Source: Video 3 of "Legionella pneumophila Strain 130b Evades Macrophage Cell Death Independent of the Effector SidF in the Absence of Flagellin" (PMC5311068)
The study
The authors infect mouse bone marrow-derived macrophages with Legionella pneumophila strain 130b or mutants of it, film them for up to three days, and test which host cell death pathways and bacterial factors matter during infection.

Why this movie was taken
It follows caspase-3/7 activity in single cells given wild-type (flagellated) bacteria; companion movies show cycloheximide treatment and a flagellin-deficient strain. One panel, bright field (grey) overlaid with TMRM (red, taken up by mitochondria according to membrane potential), a caspase-3/7 fluorescent substrate (green, reports caspase activity) and Draq7 (blue, DNA dye that cannot cross an intact plasma membrane, marks dead cells). The bacteria carry no stated fluorescent label. Epifluorescence, 10x objective, one image every 60 min; printed clock 0 to 71 hours. Scale bar 20 µm.

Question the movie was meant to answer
Do caspase-3/7 activity, mitochondrial signal and membrane integrity change in these macrophages, and if so when and in how many cells?

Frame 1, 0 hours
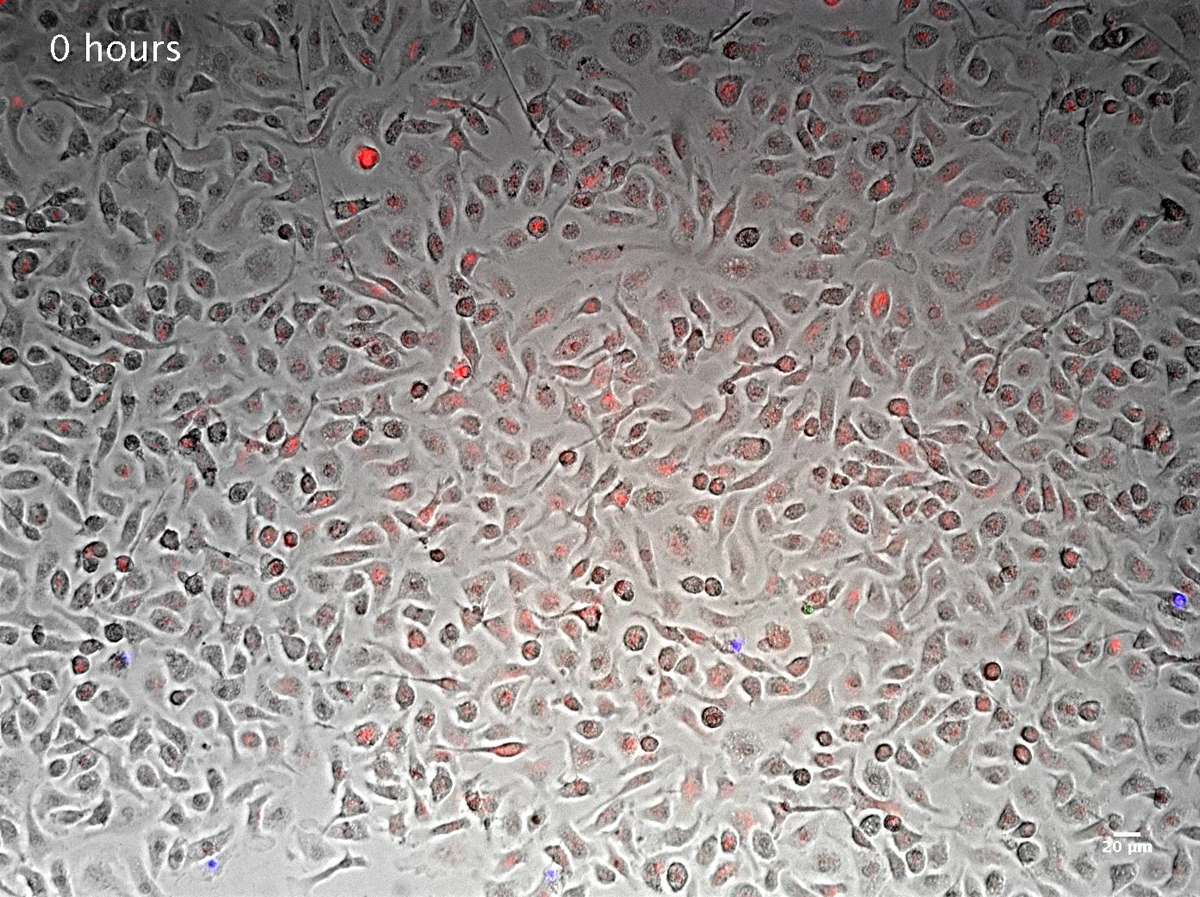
These bone marrow-derived macrophages, given wild-type *Legionella*, begin the film as a largely living, adherent layer. Macrophages normally engulf bacteria and destroy them in lysosomes. From other work, *Legionella* avoids this by injecting effectors through its Dot/Icm secretion system and building a vacuole where it replicates. Mouse macrophages can detect flagellin in their cytosol through NAIP5 and NLRC4, which activate caspase-1 and can open the plasma membrane by pyroptosis. Caspase-3 and -7 instead execute apoptosis, usually while the membrane is still intact, although caspase-1 can also activate caspase-7. The order of mitochondrial depolarisation, caspase activity and Draq7 entry in each cell should therefore help separate these routes.

Most cells are spread or spindle-shaped, with some rounder ones among them, and many hold granular TMRM around the nucleus, so their mitochondria are polarised. TMRM varies between cells, but uneven illumination may contribute, so each cell is best compared with itself later. Only about five Draq7-positive cells or remnants and one clear caspase-3/7-positive cell stand out among hundreds, probably background death from culture and handling. The unlabelled bacteria cannot be resolved, so this frame does not show which macrophages are infected.

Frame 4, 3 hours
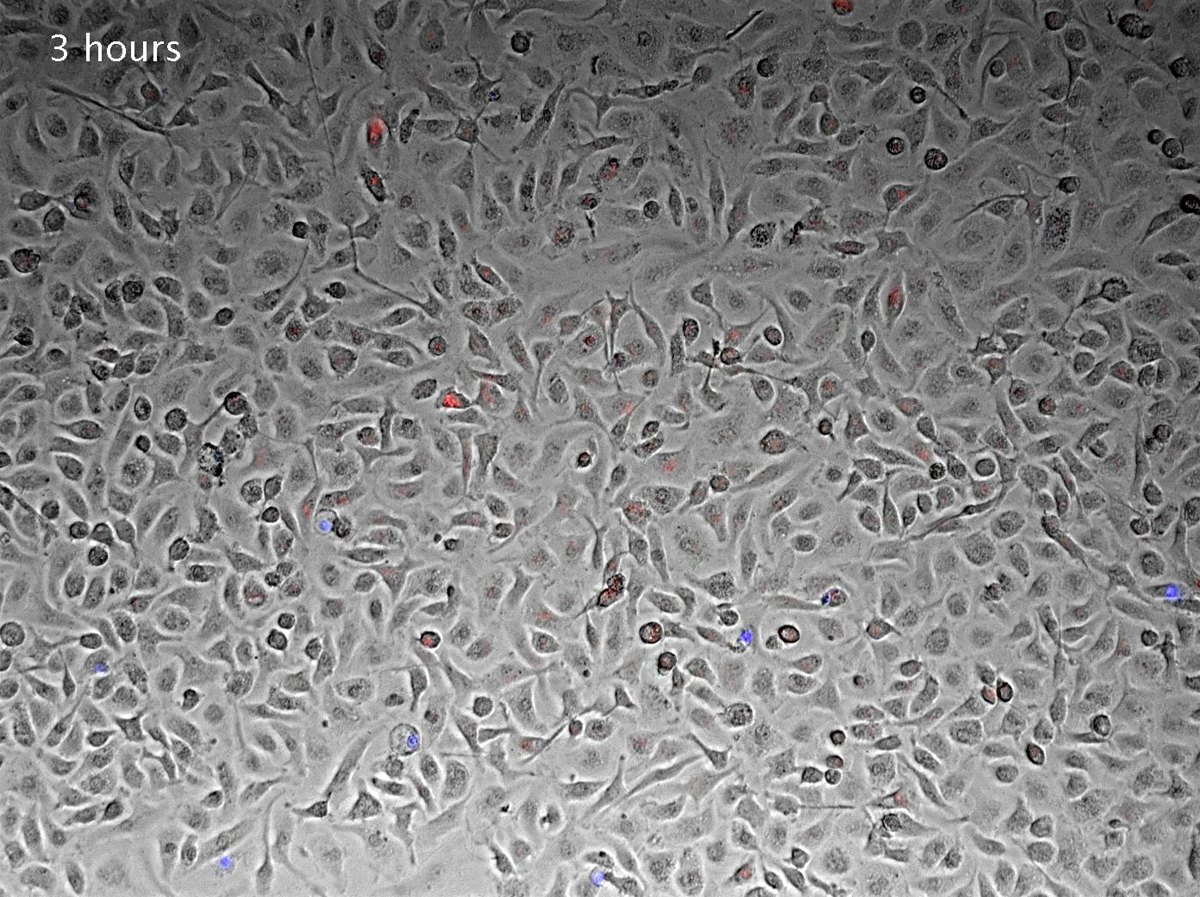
The macrophage layer stays largely alive, with membranes sealed against Draq7, while a few cells die by what look like different routes. One began with caspase-3/7 activity: its signal strengthened by 1 hour, then by 2 hours was replaced by Draq7 at about the same spot. That order fits apoptosis followed by membrane failure, and a neighbouring macrophage now lies against the remnant and may be engulfing it. Two other cells become Draq7-positive only at 3 hours, each with a small stained nucleus in a swollen, pale body and no caspase signal in any hourly image. This suggests lytic death, possibly NLRC4-driven pyroptosis, though infection is not shown and brief caspase activity could be missed.

TMRM fell across nearly all cells within the first hour, then returned faintly by 3 hours in cells that kept their shape and moved about. Such a synchronous, partly reversible drop probably reflects dye re-equilibration, bleaching or focus more than mitochondrial collapse, so the 0-hour level is a poor baseline.

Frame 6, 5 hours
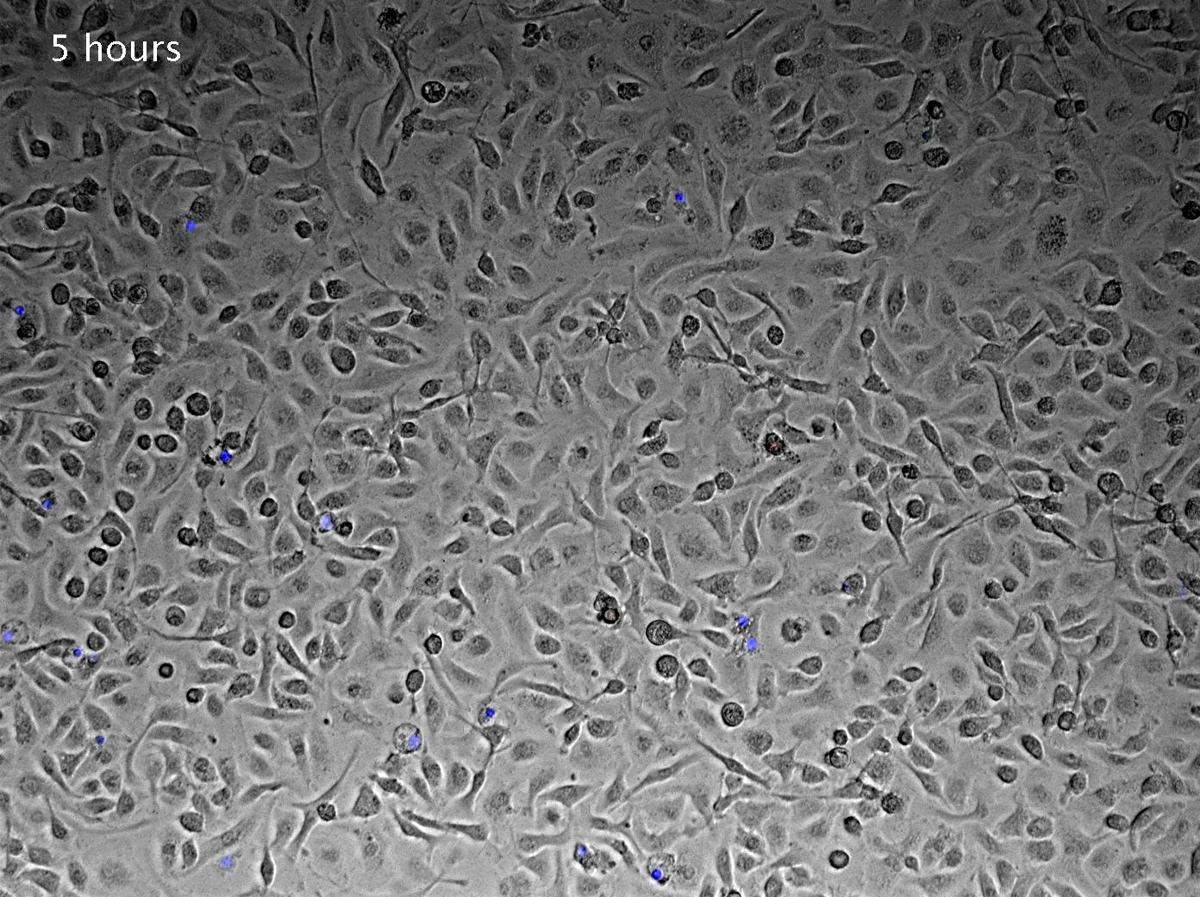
Death is becoming more frequent but still takes single macrophages, with Draq7-positive cells or remnants rising from about 8 to about 17 among hundreds. Most of the newly stained cells look lytic. Two rounded cells without visible caspase-3/7 signal at 4 hours are swollen, pale bodies with a stained nucleus at 5, as expected if membrane pores let in water. Pyroptosis is a candidate, but caspase-1 is not measured. Apoptosis is the rarer pattern: only one of the cells newly stained at 4 or 5 hours, near the lower edge, is granular with a faint caspase signal an hour before Draq7 enters. Another is dark and blebbed at 3 hours and Draq7-positive at 4, with no clear caspase signal, so its route is uncertain.

TMRM has almost vanished again, so its partial return at 3 hours did not last. The survivors still exclude Draq7, change shape and extend processes. If they are truly depolarised, glycolysis could be supplying their ATP, but dye loss or focus remains possible. Either way, the low TMRM does not yet distinguish dying cells from survivors.

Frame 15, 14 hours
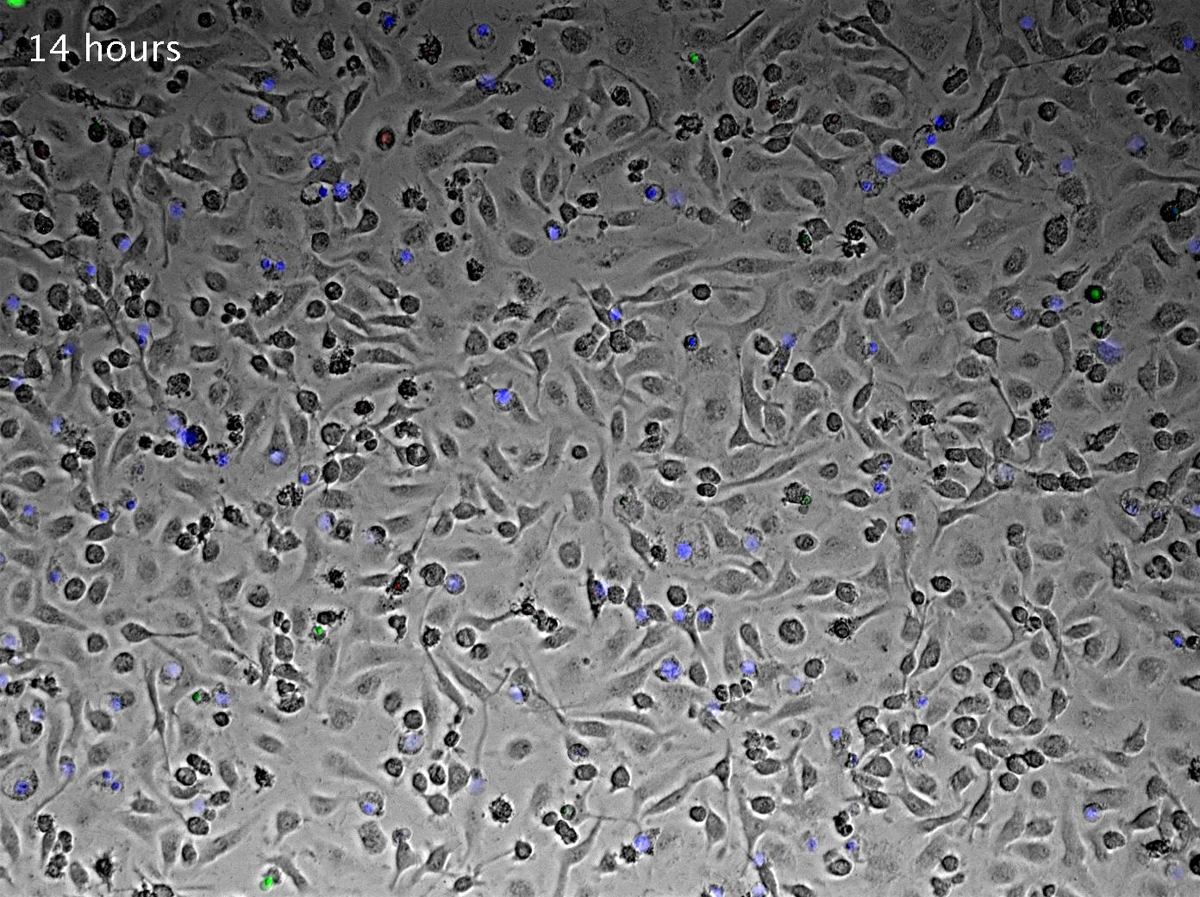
Death has spread to a sizeable minority of macrophages, and most of it looks lytic. Draq7-positive cells or remnants rise from about 17 to roughly 90, with a jump in the hourly toll by 7 hours. About 42 of the 44 macrophages that take up Draq7 between 6 and 9 hours show no caspase-3/7 signal in the preceding hourly images, nor do about three quarters of those from 10 to 14 hours. Many turn within one hour from a spread or rounded cell into a pale, swollen body around a small stained nucleus, as expected if pores let in water. NLRC4 sensing of flagellin drives such pyroptosis in mouse macrophages (PMC6622555), and in the companion movie with flagellin-deficient bacteria only 9 cells take up Draq7 from 6 to 9 hours. Pyroptosis is therefore likely, but caspase-1 is not measured and brief caspase-3/7 activity could be missed.

Apoptosis runs alongside. One macrophage was blebbed with TMRM at 5 hours, lost it by 6, probably is the cell caspase-positive at 8, and was Draq7-positive by 10. A neighbour kept its caspase signal from 8 to 11 hours before Draq7 entered. Dozens of blebbed cells still exclude Draq7.

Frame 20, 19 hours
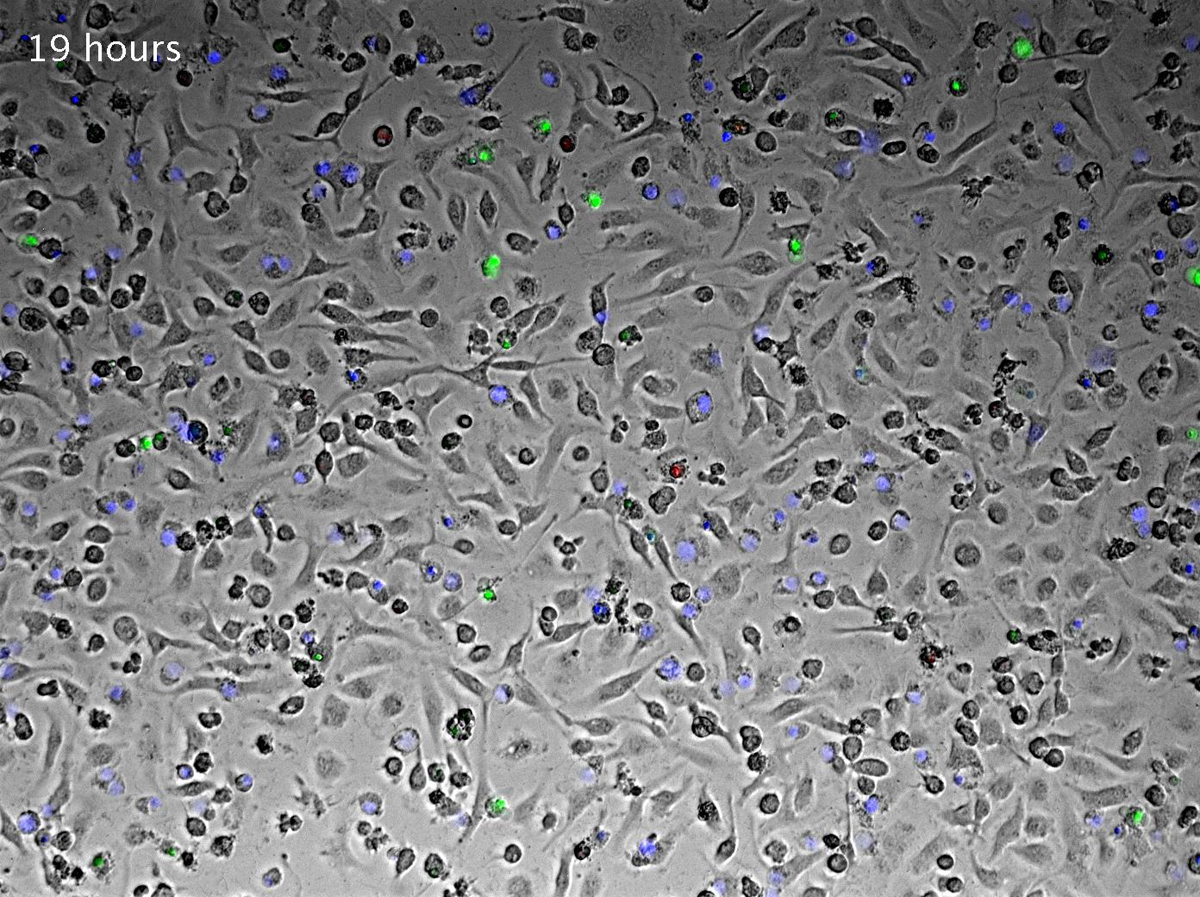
Apoptosis now accounts for a larger share of the deaths, with macrophages carrying caspase-3/7 activity rising from fewer than ten to roughly 20. About 40% of the macrophages that become Draq7-positive from 15 to 19 hours showed caspase signal in the preceding hours, against about 15% from 6 to 14 hours. The rest showed none, so lytic death probably continues too. The caspase-positive cells are scattered and light up in different hours, so each cell seems to reach its death threshold separately, perhaps because infection stage or bacterial load differs.

Three macrophages show the sequence directly. One was caspase-positive at 14 and 15 hours, carried both signals at 16, and only Draq7 at 17. Another was strongly caspase-positive at 17, mixed at 18 and Draq7-positive at 19, and a blebbed third followed within a similar time. In these cells the membrane fails one to three hours after caspase activity appears, and the caspase signal is then lost, so a remnant with Draq7 alone may still be apoptotic.

Draq7-positive remnants now number about 150, yet most macrophages remain sealed and many still spread. TMRM stands out in only a few compact cells, where shrinkage may concentrate the dye.

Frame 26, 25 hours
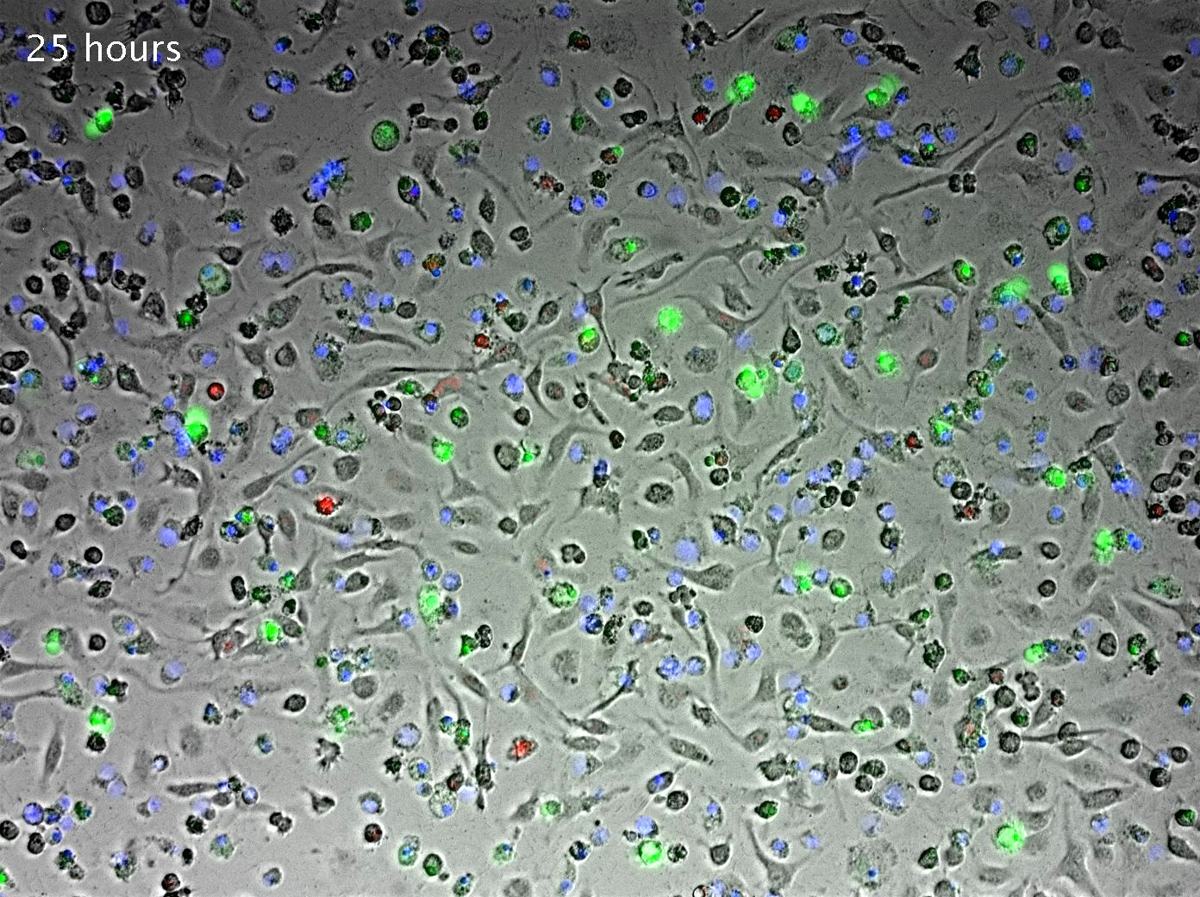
The layer has entered a wave of apoptosis. Caspase-3/7-positive macrophages rise from about 20 to roughly 60, and Draq7-positive remnants nearly double. At least half of the cells that take up Draq7 in these hours showed caspase signal beforehand, so the caspase route has overtaken the earlier caspase-negative deaths. The rise begins by 21 hours. Background caspase signal and TMRM both step up at 22 hours, so faint caspase-positive cells may be partly a dye or imaging effect, but the bright ones are convincing.

One macrophage is strongly caspase-positive at 22 hours, takes up Draq7 by 23 and is mainly Draq7-positive by 25, the same order as before. Another, probably the same rounded cell throughout, holds strong TMRM at 22 hours, carries TMRM and caspase signal together at 23 and 24, and is Draq7-positive at 25. Its caspases therefore seem to act before its mitochondria fully lose potential.

In dendritic cells, *Legionella* effectors that block translation deplete MCL-1 and trigger apoptosis, whereas macrophages hold more MCL-1 and resist in the first hours (PMC12239575). A slower loss could lower the threshold here, but that is a guess. Many spread macrophages still exclude Draq7, and a few now show TMRM.

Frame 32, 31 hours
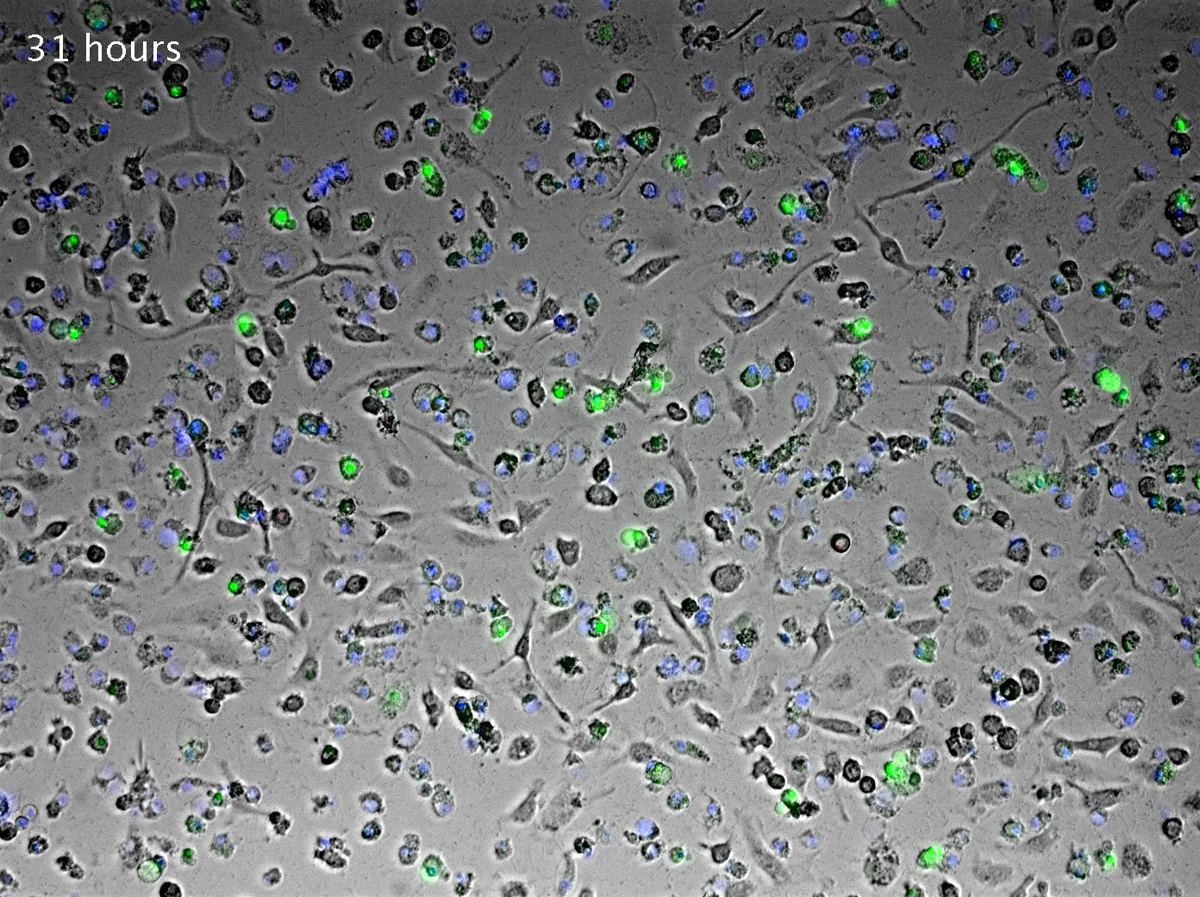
Apoptosis continues through the layer at a sustained rate. Roughly 40 to 50 macrophages show clear caspase-3/7 signal at 31 hours, mostly different cells from those at 25. The background haze at 25 hours is gone by 27, so the drop from about 60 may not be real. Draq7-positive remnants keep accumulating among granular debris, and some look faint or broken up, so their number now underestimates total death.

Bright TMRM appears to mark some macrophages about to die. A rounded cell beside a long spindle-shaped macrophage holds TMRM at 27 and 28 hours and is caspase-positive at about the same spot by 29. Another is rounded at 28 hours, bright with TMRM at 29, blebbed at 30, and has lost TMRM by 31. Shrinkage may concentrate the dye, so this need not mean hyperpolarised mitochondria. TMRM is now almost absent elsewhere, yet many spread macrophages still exclude Draq7 and change shape, so low TMRM alone still does not identify dying cells.

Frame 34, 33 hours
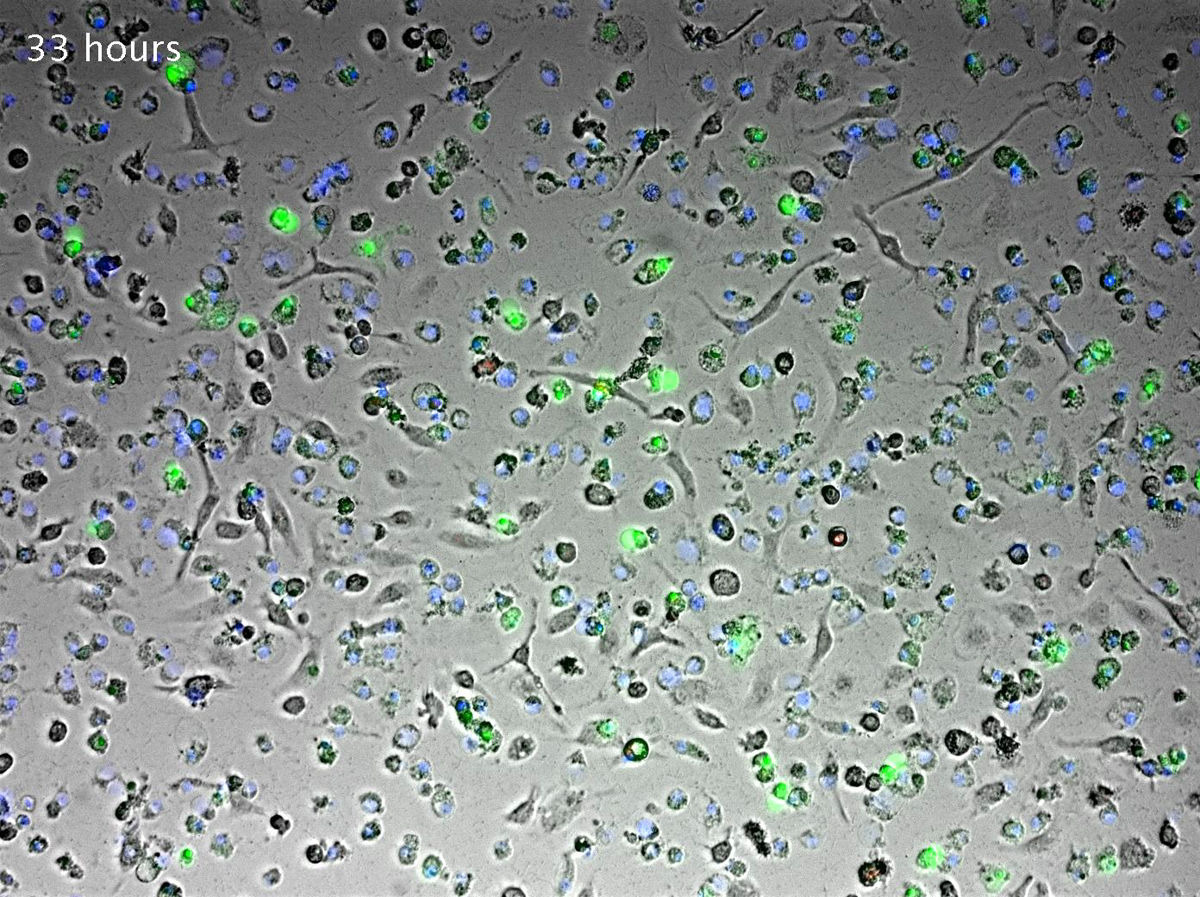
Apoptosis continues at about the same pace, with some 40 macrophages showing clear caspase-3/7 signal, and the switch into it can be abrupt. A dark, blebbed macrophage shows no clear caspase signal at 31 hours, is strongly positive by 32, and is granular by 33 with Draq7-positive material beside it. Such a jump fits the self-amplifying activation of executioner caspases known from other cells.

A rounded macrophage near the lower centre carries TMRM and caspase signal together at 33 hours, again suggesting that caspases act before mitochondrial potential is fully lost. Another round cell, however, holds TMRM throughout without caspase signal or Draq7, so bright TMRM does not reliably mean that death is only an hour or two away.

One spread macrophage turns coarsely granular by 32 hours, with Draq7 at its edge and only faint caspase signal. It may be lysing, or taking up a dead neighbour. Many spindle-shaped macrophages still exclude Draq7.

